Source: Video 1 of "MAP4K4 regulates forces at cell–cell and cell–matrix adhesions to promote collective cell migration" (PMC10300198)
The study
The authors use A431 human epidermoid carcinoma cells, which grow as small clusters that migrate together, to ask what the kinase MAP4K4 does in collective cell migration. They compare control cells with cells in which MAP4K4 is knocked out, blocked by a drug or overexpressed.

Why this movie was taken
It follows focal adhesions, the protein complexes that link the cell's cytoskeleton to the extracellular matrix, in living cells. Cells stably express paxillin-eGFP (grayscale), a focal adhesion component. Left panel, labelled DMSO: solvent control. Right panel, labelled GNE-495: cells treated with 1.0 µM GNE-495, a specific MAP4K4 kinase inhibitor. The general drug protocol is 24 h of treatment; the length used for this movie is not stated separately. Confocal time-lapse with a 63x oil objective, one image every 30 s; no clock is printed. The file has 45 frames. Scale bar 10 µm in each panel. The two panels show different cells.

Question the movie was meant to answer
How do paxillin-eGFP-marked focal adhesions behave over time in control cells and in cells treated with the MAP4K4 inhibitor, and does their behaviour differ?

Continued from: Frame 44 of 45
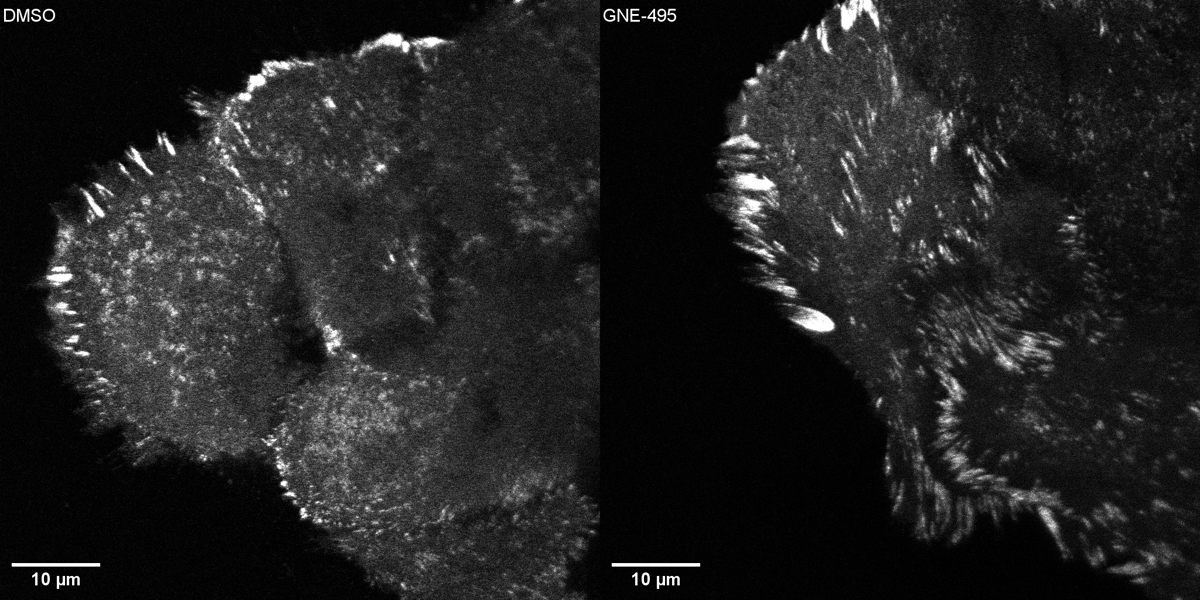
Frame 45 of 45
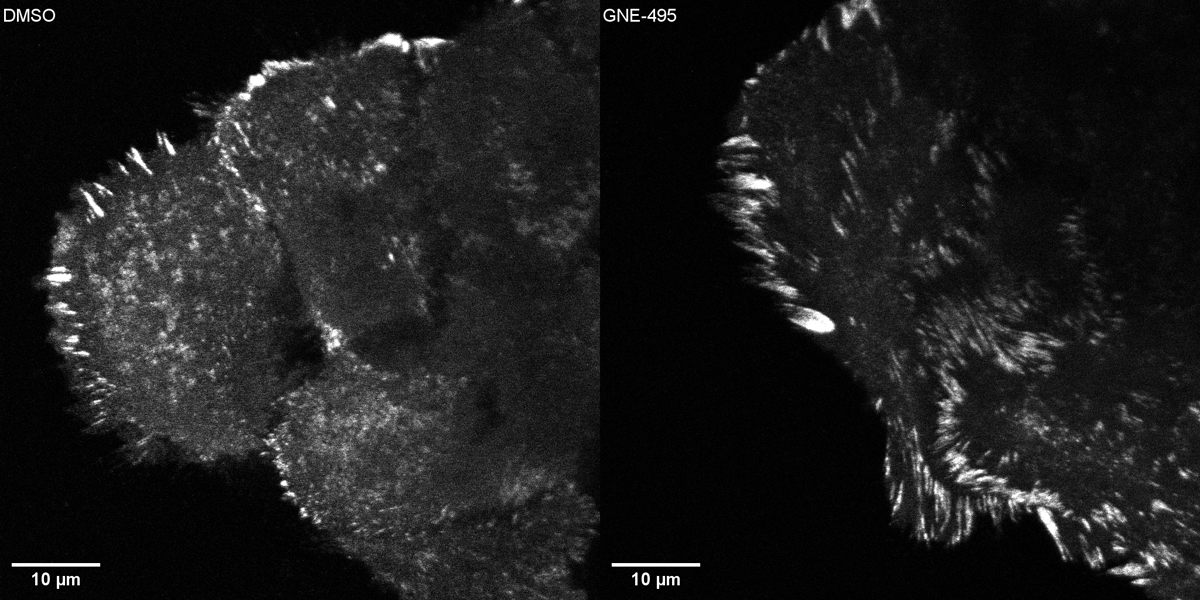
Neither cluster visibly remodels its adhesions in these last 30 s. In the GNE-495-treated upper cell, paxillin dims in the inner streaks and the diffuse pool together, while contacts in the lower cell sharpen. A tilting or drifting focal plane explains this better than disassembly, because the streaks keep their positions and orientations. The control cells hold their edge rows, border contacts and basal puncta almost unchanged, as expected when their turnover takes minutes.

Over the full 22 min, control cells repeatedly protruded, built small adhesions, strengthened some and released others. The inhibited cells kept the same large edge plaques, which slid inward by only about 2 µm while the lowest one enlarged; their edge advanced only in the concave stretch below the plaques, and inner streaks remodelled modestly. This fits MAP4K4 kinase activity promoting adhesion disassembly, so that its loss probably leaves the cells gripping too persistently where large plaques form. With one cluster per condition and no measured lifetimes, altered contractility or reduced protrusion remains possible as a cause.

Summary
A431 cells move by protruding, gripping matrix through integrin adhesions, loading those contacts with actomyosin and releasing them. Paxillin-eGFP shows where contacts assemble. From 0 to 4 min, the upper control lobe advanced several micrometres and placed small adhesions near its new front. By 11 min, the left cell's margin lay farther out, and its crowded lower contacts had resolved into fewer, longer adhesions. Its lower corner and flank then drew in by 15.5 and 18.5 min as contacts disappeared, while its upper margin pushed toward the lobe; the flank re-extended by 21.5 min as other adhesions held.

The GNE-495-treated cells began with large edge plaques and long inner streaks. Most of the common shift in that panel, about 3.5 µm, is stage drift, because specks on the substrate and interior contacts share it. Relative to the substrate, several plaques stayed recognizable for 22 min, sliding about 2 µm inward, and the convex edge retreated slightly. The lowest plaque roughly doubled in visible area. The inhibited cells could still protrude: between about 6 and 11 min, the concave edge below the plaques filled in by roughly 3 µm over small puncta. Synchronous dimming in either panel was probably focus.

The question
Partly. Control adhesions repeatedly appear, strengthen and disappear as margins move (frames 1, 9, 23, 32, 38 and 44). Inhibited cells retain larger edge plaques, especially the lowest one, recognizable from frame 1 to 45. After drift correction, about half of the control edge-adhesion area was still occupied 6 min later, against about three quarters under inhibition (roughly a quarter and a third expected by chance). The free edge gained about 60 µm² per 3 min in controls and about 10 in inhibited cells, with losses nearly as large. Adhesion behaviour therefore differs in this pair, and slower disassembly is the simplest reading. Earlier work linked MAP4K4 to adhesion dissolution through moesin competing with talin or through Arf6-driven endocytosis, although in medulloblastoma cells inhibiting it reduced active integrin β1 at basal adhesions [PMC5955425]. Some inner contacts fade and others form under inhibition, so turnover is not abolished. One cluster per condition, focus changes, no lifetimes of single adhesions and no pre-treatment images leave altered contractility, reduced protrusion or cell-to-cell variation open.

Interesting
1. Inhibited edge plaques slide inward slowly and the lowest one grows instead of dissolving (frames 1, 23, 43). Elsewhere, microtubule-linked sliding of mature adhesions ended in disassembly within about 10 min [PMC11217342], so sliding and dissolution might be uncoupled here. Moderate confidence for sliding, lower for growth, because brightness changes with focus. Fiducial beads with traction-force imaging would test this; mild myosin inhibition should slow sliding.

2. The left control cell alternates extension and release within minutes, with different stretches of one margin out of step (frames 23, 27, 32, 38, 44), perhaps through local feedback between protrusion and contractility. The alternation is clear, a regular rhythm is not. Longer movies with actin and RhoA/Rac sensors, plus kymographs across many cells, could test it.

3. Under inhibition, protrusion is confined to the concave edge without large plaques (frames 12, 18, 23), and the inner fan of streaks reshapes more than the lowest plaque. Large plaques might hold the edge locally, or membrane tension might simply straighten a concave margin. Low to moderate confidence. Drug washout with TIRF imaging, paxillin FRAP and vinculin tension sensors at both sites could separate these.

